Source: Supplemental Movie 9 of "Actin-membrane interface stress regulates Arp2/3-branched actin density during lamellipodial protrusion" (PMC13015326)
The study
The authors use cultured mouse fibroblasts with endogenously tagged Arp2/3 complex (which makes branched actin) to ask how the surface cells sit on, cell shape and mechanical conditions relate to branched actin at the cell edge. These cells cannot make their own fibronectin.

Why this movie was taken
It is the vehicle control (DMSO only) for experiments with the myosin II inhibitor para-amino-blebbistatin. Cells are on glass coated with poly-L-lysine, which holds them by charge rather than through integrins. One merged confocal panel shows Arpc2-mScarlet (Arp2/3 complex) and GFP-paxillin (adhesion protein); the colours are not stated, but presumably magenta is Arpc2 and green is paxillin. DMSO was added between frames 1 and 2 according to the movie legend; the figure legend says at 10 min. The printed clock runs from 00:00 to 63:27 (apparently min:s). Scale bar 10 µm.

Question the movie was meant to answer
How do cell outline, spread area and the distribution of the two markers behave over about an hour with vehicle alone?

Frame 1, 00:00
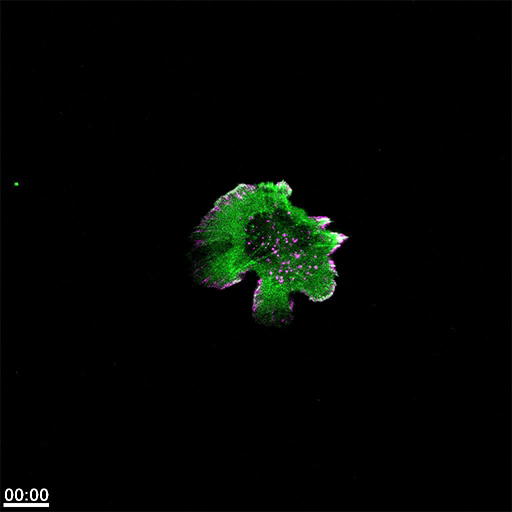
This fibroblast spreads by pushing its membrane outward with branched actin, which Arp2/3 nucleates at the edge, while myosin II pulls the actin network inward. On fibronectin, integrins would couple that network to the substrate through paxillin-containing adhesions. Here poly-L-lysine holds the membrane by charge, and the cell cannot make its own fibronectin, so integrin anchorage should be weak, although serum proteins or other matrix could still provide some. The wider experiment asks what happens when myosin is inhibited; this cell will receive only DMSO, so it shows how much shape and marker distribution drift on their own.

Before vehicle, the cell is already spread to roughly 35 µm across, but unevenly: a broad fan on one side, and rounded lobes and pointed protrusions elsewhere, separated by deep notches. Arpc2 lines much of the margin in broken segments, suggesting that branched actin assembles in local patches, including along the sides of lobes. Paxillin is mostly diffuse, with enrichment alongside Arpc2 at some tips and a few thin streaks near the dim oval that is probably the nucleus. Few large, mature adhesions are evident. Arpc2 puncta in the cell body are probably endosomal or endocytic actin. One frame cannot tell which edges are advancing.

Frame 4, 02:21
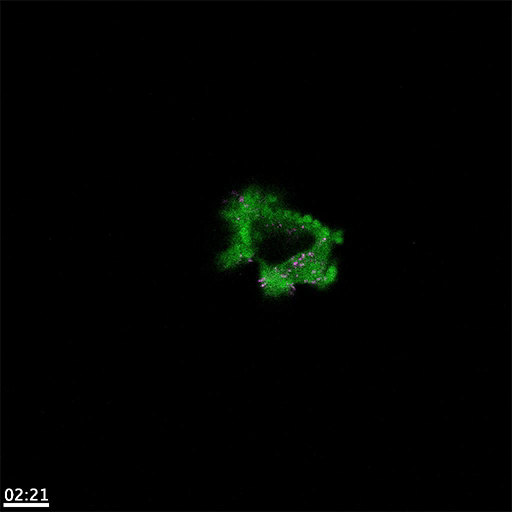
The cell probably has not lost its spread area: the apparent shrinkage and blurred margin are best explained by the confocal plane shifting above the substrate, perhaps when the vehicle was added. The deep notch and lower lobes keep their places, while the nucleus now excludes paxillin as a sharp void where the dim oval was, supporting that identification. Thin lamellipodia would lie below such a plane, so the missing Arpc2 rim does not show that branched actin disassembled. Real partial retraction, from contraction or disturbance of the medium, cannot be excluded until the basal edge is visible again.

This plane shows a row of round bulges, each about 2 µm wide, along one side. They are probably blebs, filled with diffuse paxillin and largely lacking Arpc2. In other weakly adherent cells, myosin-driven pressure pushes membrane off the cortex this way. Whether they are new is unclear, since this level was not seen before.

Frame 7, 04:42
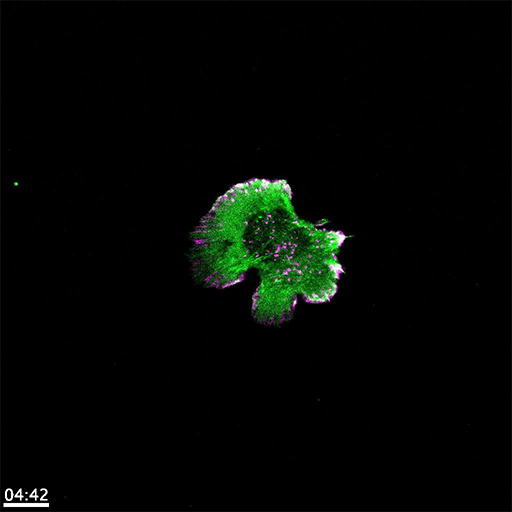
The fibroblast kept its spread area: with its basal surface back in focus, it again spans about 36 µm, with the fan, deep notch and lobes in place and slightly more area than at the start. A fluorescent speck on the glass beside the cell vanished in the previous frame and is now back, unchanged, which supports the focus explanation over collapse and full respreading within about two minutes. The basal edge beside the former row of bulges is smooth, so any blebs probably sit higher on the cell.

Arp2/3 lines most of the fan and lobes, including the hollows between neighbouring points, whereas the one long concave edge between the fan and the opposite lobes carries mostly paxillin. That edge may be under tension from contractile actin, with little branched assembly. Paxillin overlaps Arpc2 along part of the fan and at the small lobes, consistent with nascent adhesions, although paxillin can also gather in lamellipodia without anchoring them. Elsewhere in the fan, Arpc2 forms radial streaks at a frayed edge, perhaps folds or ribs in a poorly anchored lamellipodium. Thin, paxillin-containing projections could be filopodia or retraction fibres.

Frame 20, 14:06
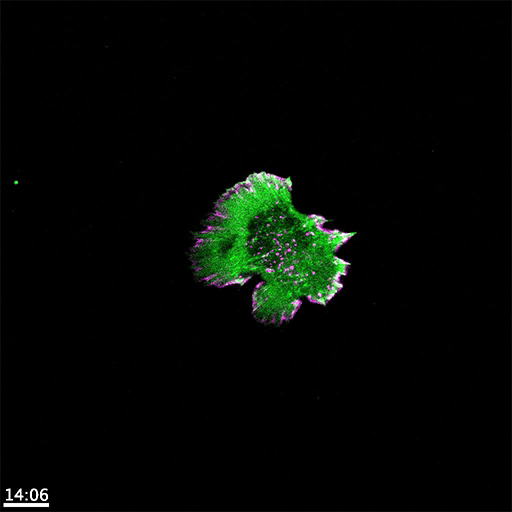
The fibroblast reshapes its edge locally while keeping its overall plan and slightly increasing its spread area, by about 7% since 04:42: fan, smooth concave edge and lower lobes all persist. On the side opposite the fan, the thin projection becomes a broad, pointed wedge over several minutes, although its tip advances by less than 1 µm. Arpc2 lines the wedge's flanks while paxillin reaches its tip, so branched actin has probably filled in membrane beside a tip that stayed attached. A neighbouring projection widens similarly, and the rounded lobe below it becomes angular. Pulling in of membrane between fixed points, by myosin or membrane tension, could also sharpen these outlines.

Along the fan, the radial Arpc2 streaks spread into the formerly smoother rim, which becomes serrated. Part of the fan's outer edge thins or draws back by about 2 µm by 11:45 and refills by 14:06, so the fan was already fluctuating while the rest of the cell held. Reshaping was under way before 10 min, so it need not reflect DMSO, whose timing is disputed.

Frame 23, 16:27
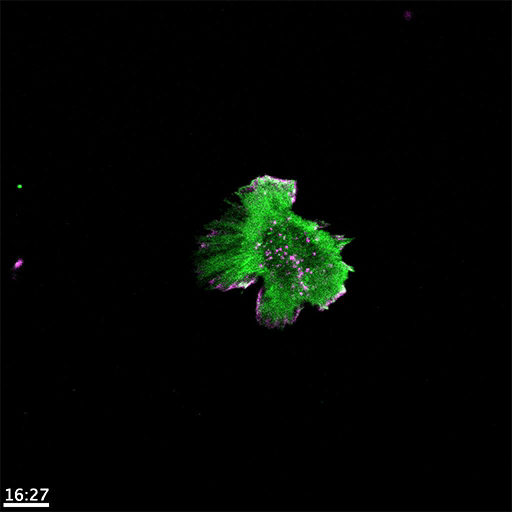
The fan's lamellipodium loses its continuous edge here, while branched actin persists on the neighbouring lobes. Dark radial gaps open between paxillin-containing ribs along the fan's outer flank, and Arpc2 fades there to scattered patches, yet the outermost ribs retreat by only about 1 µm. Around the whole cell, the share of the margin lined by Arpc2 drops from about 80% to 50%, while in-focus area falls only about 8%, so the edge machinery weakens before most of the area is lost. Thin membrane has probably folded, pulled back or lifted between ribs that still touch the substrate, as weak anchorage under contractile tension would allow. The speck on the glass stays sharp, so a focal shift is an unlikely cause.

At the fan's upper end, Arpc2 now lines more of the flank turning into the concave edge, so assembly there has probably broadened. The opposite wedge thins and its tip withdraws about 1 µm relative to the glass, losing much of its Arpc2: the earlier infilling was transient. The dish itself shifts by about 1 µm between these frames, so a mechanical disturbance, perhaps from handling, remains possible; it also follows the disputed 10 min addition.

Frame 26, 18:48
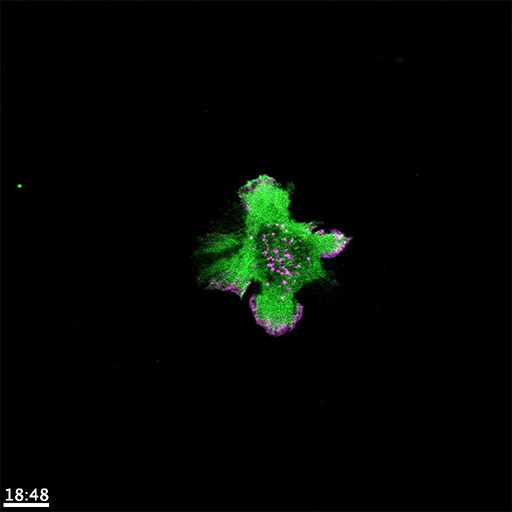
The fibroblast now loses real spread area, about 13% in one 2.4-minute interval, retracting between a few lobes that keep or rebuild their branched actin. The Arpc2-rich corner opposite the fan accounts for most of it: its edge withdraws roughly 6–7 µm, more than halving the area of that sector and leaving faint wisps, probably retraction fibres or lifted membrane. The fan's upper flank thins to a dim radial haze, while the upper lobe loses a corner. Crisp rims on the remaining lobes and a sharp speck on the glass argue against focus as the cause. Local adhesion failure under myosin-driven tension would fit, and the lost corner shows that an Arpc2-rich edge is not necessarily secure.

Meanwhile, the lower lobe advances about 2 µm behind a nearly continuous Arpc2 rim as its base narrows. The thinned wedge becomes a rounded, Arpc2-lined lobe with its tip almost unmoved, so the infilling I called transient has resumed. Freed membrane or actin subunits could favour these lobes, but that is a guess. Because only vehicle was added, such changes do not require myosin inhibition.

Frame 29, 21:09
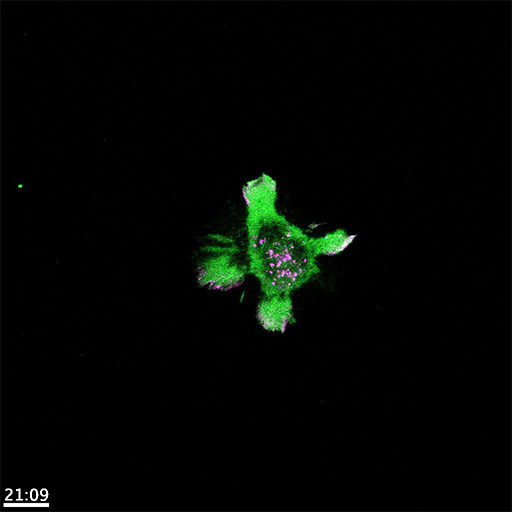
The fibroblast keeps pulling in between its attached ends, becoming a compact body with narrow arms; since 14:06 it has lost about a third of its in-focus area. The upper lobe narrows from about 11 to 7 µm and the lower from about 11 to 8 µm, while their tips, and the outer limit of the fan, shift by about 1 µm or less. Myosin-driven tension acting between firmer contacts would explain this. A paxillin streak remains where the fan's corner was, and an Arpc2- and paxillin-containing fragment remains beside the opposite lobe, probably at spots where attached membrane resisted retraction.

A dark gap now nearly separates the fan from the body. The fan probably still connects above the focal plane, its inner part having lifted as the body contracted; severing cannot be excluded.

Branched actin leaves most of the margin: Arpc2 lines only about 30% of it, against about 80% at 14:06. The lower lobe loses most of its continuous rim, which weakens my guess that freed material favoured it. In the lobe opposite the fan, Arpc2 instead concentrates with paxillin at the tip, which advances slightly less than 1 µm. The glass stays in focus, so the clearer body outline reflects contraction and thickening rather than a focal shift.

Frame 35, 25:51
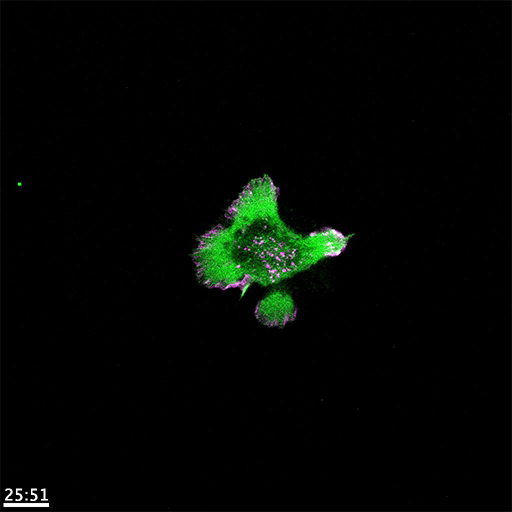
The fibroblast re-spreads on its fan side, reversing part of the retraction. By 23:30 the fan has refilled between its ribs and rebuilt a serrated Arpc2 rim. By 25:51 it joins the body broadly, which makes the severing I raised unlikely. Its outer limit moves only about 1 µm, so branched actin has probably mostly refilled membrane behind persisting contacts. The fan's lower corner now reaches the paxillin streak, which stayed in place, supporting its reading as an attached remnant.

The upper lobe first gains Arpc2 along both flanks, then spreads toward the fan, nearly closing the notch. The opposite lobe thickens at its base and rounds its Arpc2-rich end behind a thin paxillin-containing spike.

The lower lobe's neck, by contrast, dims and then disappears as the body edge withdraws toward the fan. Its outer tip barely moves and keeps a patchy Arpc2 rim. The neck probably lifted out of focus, as the fan's link did, although separation remains possible. Vehicle-treated cells can evidently retract and recover within minutes.

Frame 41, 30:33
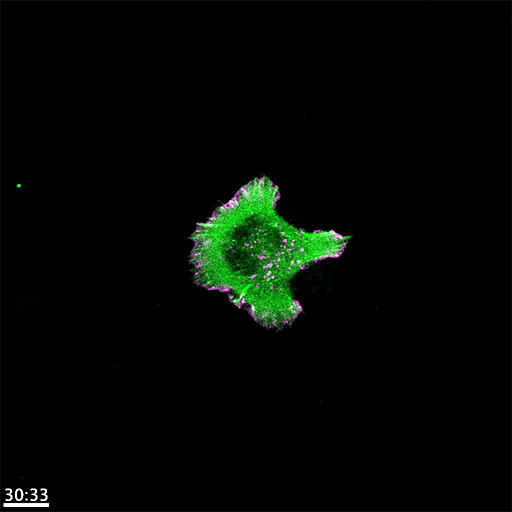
The fibroblast re-spreads by filling the gaps between its lobes on the fan side rather than extending their tips, regaining about 85% of its area at 14:06. By 28:12 the lower lobe has rejoined the body through a neck about 7 µm wide, so it had probably lifted out of focus rather than separated, and by 30:33 that base is broader still. The fan and upper lobe merge along an Arpc2-lined margin where the notch was, while the outer tips move by only about 1 µm or less. Arpc2 again lines about 80% of the margin, so branched actin probably drives membrane into these gaps, with the persisting tip contacts limiting retraction.

Recovery is one-sided. The fan sector now covers slightly more area than before the retraction, whereas the corner lost at 18:48 and the bay between the upper and opposite lobes do not refill, so the cell has become polarised toward the fan.

Membrane with Arpc2 also spreads around the paxillin streak, linking the fan to the lower lobe. Fine radial paxillin streaks become clearer in the fan and upper lobe; they could be small adhesions forming under tension, or ribs. In the opposite lobe, Arpc2 shifts from a concentrated tip to a thin rim along both flanks. The smooth concave edge between that lobe and the upper lobe still has little Arpc2, consistent with continued tension there.

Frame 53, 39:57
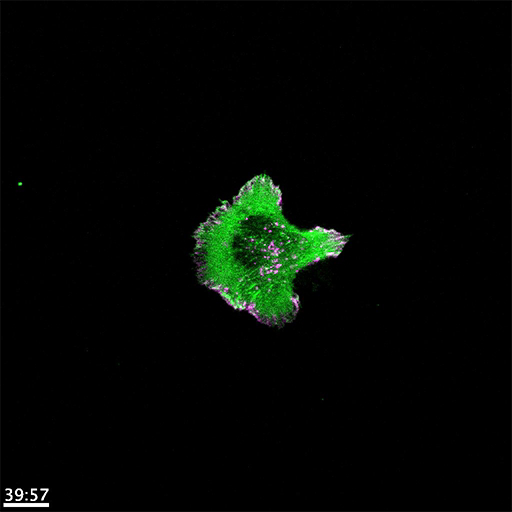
The fibroblast has settled into a steadier spread state, remodelling its margin and probably its adhesions while its area stays within about 2%. Between the fan and the lower lobe, the ragged margin fills in over about 5–7 minutes, as dense patches containing Arpc2 and paxillin give way to a nearly continuous edge. Branched actin has therefore probably advanced membrane past the old paxillin streak by 1–2 µm.

Behind this new edge, several oblique, roughly parallel paxillin streaks appear by 35:15, are clearest at 37:36 and partly persist. Their shared alignment between margin and cell body suggests small adhesions loaded by contractile actin, so integrin anchorage, perhaps to serum-derived ligand, may exist despite the poly-L-lysine.

Elsewhere the edge is nearly balanced. The fan draws in slightly, loses its most prominent paxillin ribs and keeps a serrated Arpc2 rim, while a shallow notch reopens beside the upper lobe. Small Arpc2 patches appear on the long concave edge at 35:15 and are gone by 39:57, so that edge is not wholly silent. The opposite lobe's spiked tip stays put, with paxillin and Arpc2 in short streaks behind it. The large retraction was thus an episode that reversed on the fan side, not a progressive response to vehicle; the corner lost on the opposite side is still missing.

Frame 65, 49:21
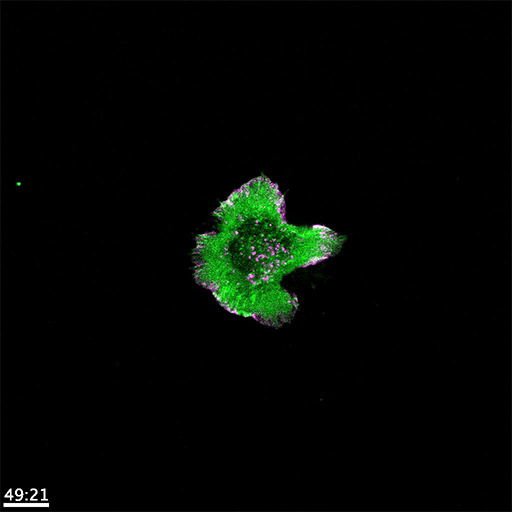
The fibroblast slowly seals its margin between the fan and upper lobe, then gives part of it up abruptly. By 44:39 an Arpc2-lined edge fills the shallow notch there and mostly holds through 47:00. By 49:21 a notch about 3.5 µm deep reopens in about the same place, while the tips on either side barely move. Weak anchorage between firmer contacts, under myosin-driven tension, would explain this recurrence, and also the deepening bay between the lower and opposite lobes. The cell's area hardly changes, because gains elsewhere offset these losses: the margin between the fan and lower lobe creeps outward by about 1 µm. This is a local exchange of protrusion and retraction, unlike the earlier cell-wide retraction.

The upper lobe meanwhile gains Arpc2 down the flank facing the opposite lobe and widens by about 1 µm, so the usually Arpc2-poor concave edge can start sustained branched assembly. In the opposite lobe, Arpc2 and paxillin first concentrate toward the tip, then favour the flanks.

The oblique paxillin streaks gradually lose their alignment after 42:18. If they were adhesions, they turned over without maturing.

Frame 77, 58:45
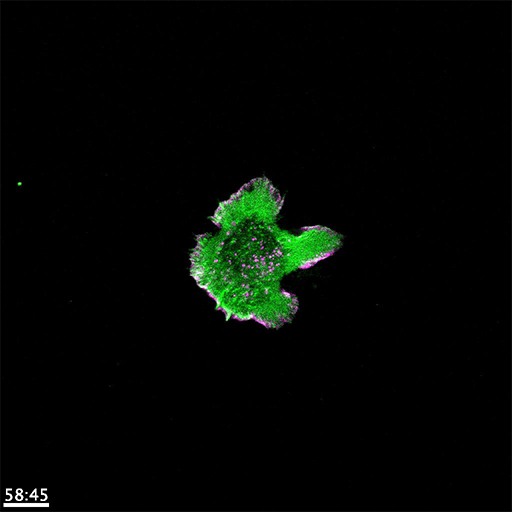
The fibroblast keeps exchanging protrusion and retraction at constant area. By 54:03 the notch between the fan and upper lobe has partly refilled, from about 4 to 2.4 µm deep, behind a serrated Arpc2 margin, but it deepens again to nearly 4 µm by 56:24 and remains open at 58:45. Recurrence at one site while both flanking tips hold suggests a persistently weak contact that branched actin can cover but not secure.

The upper lobe's Arpc2 gain on its inner flank was also transient: its base pulls in, restoring the smooth, paxillin-rich concave edge. The opposite lobe loses its pointed tip, withdraws about 1 µm and evens out in paxillin, while Arpc2 persists along its flanks, strongest on the side facing the lower lobe.

Between the fan and lower lobe, the margin advances by a further 1–1.5 µm. A new set of paxillin streaks forms just behind it around 54:03–56:24, closer to the edge than the earlier ones, and two short, paxillin-rich spikes form there, one visible by 56:24. The spikes extend 1–2 µm beyond the earlier edge, so local outgrowth is likelier than retraction alone. The streaks' new position suggests fresh assembly behind an advancing edge rather than the old streaks returning.

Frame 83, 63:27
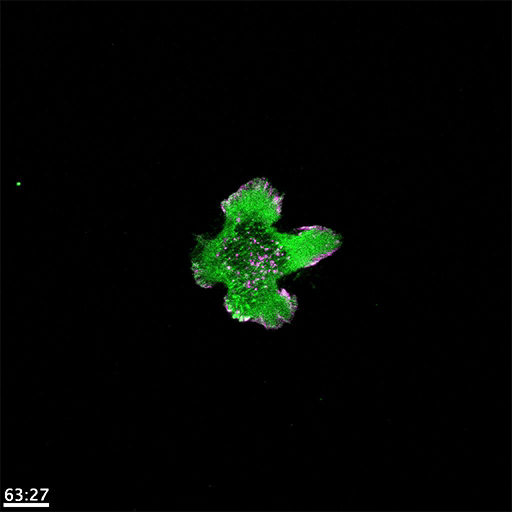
The fibroblast retracts again, losing about 7% of its area, and ends as four arms around a compact body; the outline recalls 21:09, but the cell is clearly larger. By 61:06 the margin between the fan and lower lobe breaks down first: its Arpc2 rim and spikes are replaced by a ragged edge, with small paxillin-containing remnants outside and bright oblique streaks inside. By 63:27 a notch cuts about 4 µm inward there. The fan's upper part thins to wisps and the upper lobe loses its fan-facing corner, while the outer tips shift by only about 1 µm or less. Nearly all the loss falls in the fan, the side that had regrown. Myosin-driven tension pulling weakly held membrane between firmer contacts remains the likeliest cause; the streaks beside the failing edge could be small adhesions under load.

Branched actin is partly lost and partly redistributed: Arpc2 lines about 60% of the margin, down from about 80% at 58:45. It joins paxillin in patches on the lower lobe's new fan-side edge, brightens at that lobe's opposite corner, and stays along both flanks of the opposite lobe. With vehicle alone, this cell's outline thus changes substantially while Arp2/3 stays enriched at parts of the edge. One cell cannot set the typical range.

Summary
This fibroblast spreads as Arp2/3-built branched actin pushes its margin outward, while contractile tension, probably from myosin II, pulls inward against weak anchorage to poly-L-lysine. It began about 35 µm across, with a fan, lobes and patchy Arpc2 along the edge; the apparent shrinkage at 02:21 was a focal shift, since a speck on the glass vanished too. Its margin was already reshaping by 14:06. By 21:09 it had retracted into a compact body with arms, losing about a third of its in-focus area, while the share of margin lined by Arpc2 fell from about 80% to 30%. Most outer tips barely moved, although one Arpc2-rich corner withdrew 6–7 µm. From 23:30 to 30:33 it refilled the gaps on the fan side, where it slightly exceeded its earlier area, but the lost corner and the bay beside the upper lobe never refilled. Area then stayed within about 2% until 58:45, at about 85% of its earlier value, while local protrusion and retraction offset each other. A notch between the fan and upper lobe sealed by 44:39, reopened by 49:21 and afterwards only partly refilled. A second, smaller retraction, about 7%, left four arms at 63:27. Arpc2 kept moving between edge segments; paxillin stayed mostly diffuse, with transient streaks. Tension and adhesion were inferred, not measured.

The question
The movie answers this partly. With vehicle alone, area fell by about a third between 14:06 and 21:09, recovered to about 85%, held steady for nearly half an hour and dipped slightly at the end. The outline changed more than the area and ended polarised toward the fan, so recovery was incomplete. Arpc2 remained enriched on parts of the margin in every in-focus frame, least at 21:09, and its location changed; paxillin remained largely diffuse, overlapping Arpc2 at some edges. Whether adding DMSO triggered the first retraction is unclear. The focal jump at 02:21 fits the movie legend's timing, which would put the addition well before it, but the dish also shifted by about 1 µm at 16:27, as the retraction began. An untreated cell on poly-L-lysine from the same study (Movie 7) also developed lobes on narrow necks and lost about half its area, but over about three hours, so such shapes need no addition although this speed is unusual there. In the paired inhibitor movie (Movie 10), a cell spread about fivefold after blebbistatin, which fits myosin limiting spread area. These are single cells and cannot give the normal range.

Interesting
1. Several tips held within about 1 µm through each retraction, although the opposite lobe's tip crept in by 2–3 µm after 21:09. Membrane between tips failed repeatedly, notably at the notch beside the upper lobe. Refilling was one-sided: gaps on the fan side closed, the bays on either side of the opposite lobe did not. Firmer contacts may set a template for re-spreading, with local branched assembly deciding which gaps close. The pattern is clear; the cause is uncertain. In keratocytes, weak adhesion also makes protrusion and retraction rates more variable while area stays constant (PMC3086868). Interference reflection or TIRF imaging could map contacts, and cutting one tip by laser would test whether it guides refilling.

2. Oblique, aligned paxillin streaks appeared around 35:15–42:18, a new set formed nearer the advancing margin around 54:03–56:24, and streaks lay inside the failing edge at 61:06. They may be integrin adhesions on serum-derived ligand, despite poly-L-lysine. Focus on the glass was stable, but folds could still contribute, so confidence is moderate to low. Staining for active integrin, serum-free medium and integrin blocking would test this.

3. The smooth concave edge beside the upper lobe usually had little Arpc2, gained patches briefly at 35:15 and more near 49:21, then lost it as the base pulled in. Tension could suppress branched assembly there, or low assembly could allow contraction. The association is fairly clear, the direction unknown. Membrane-tension sensors with local Rac activation could separate these.

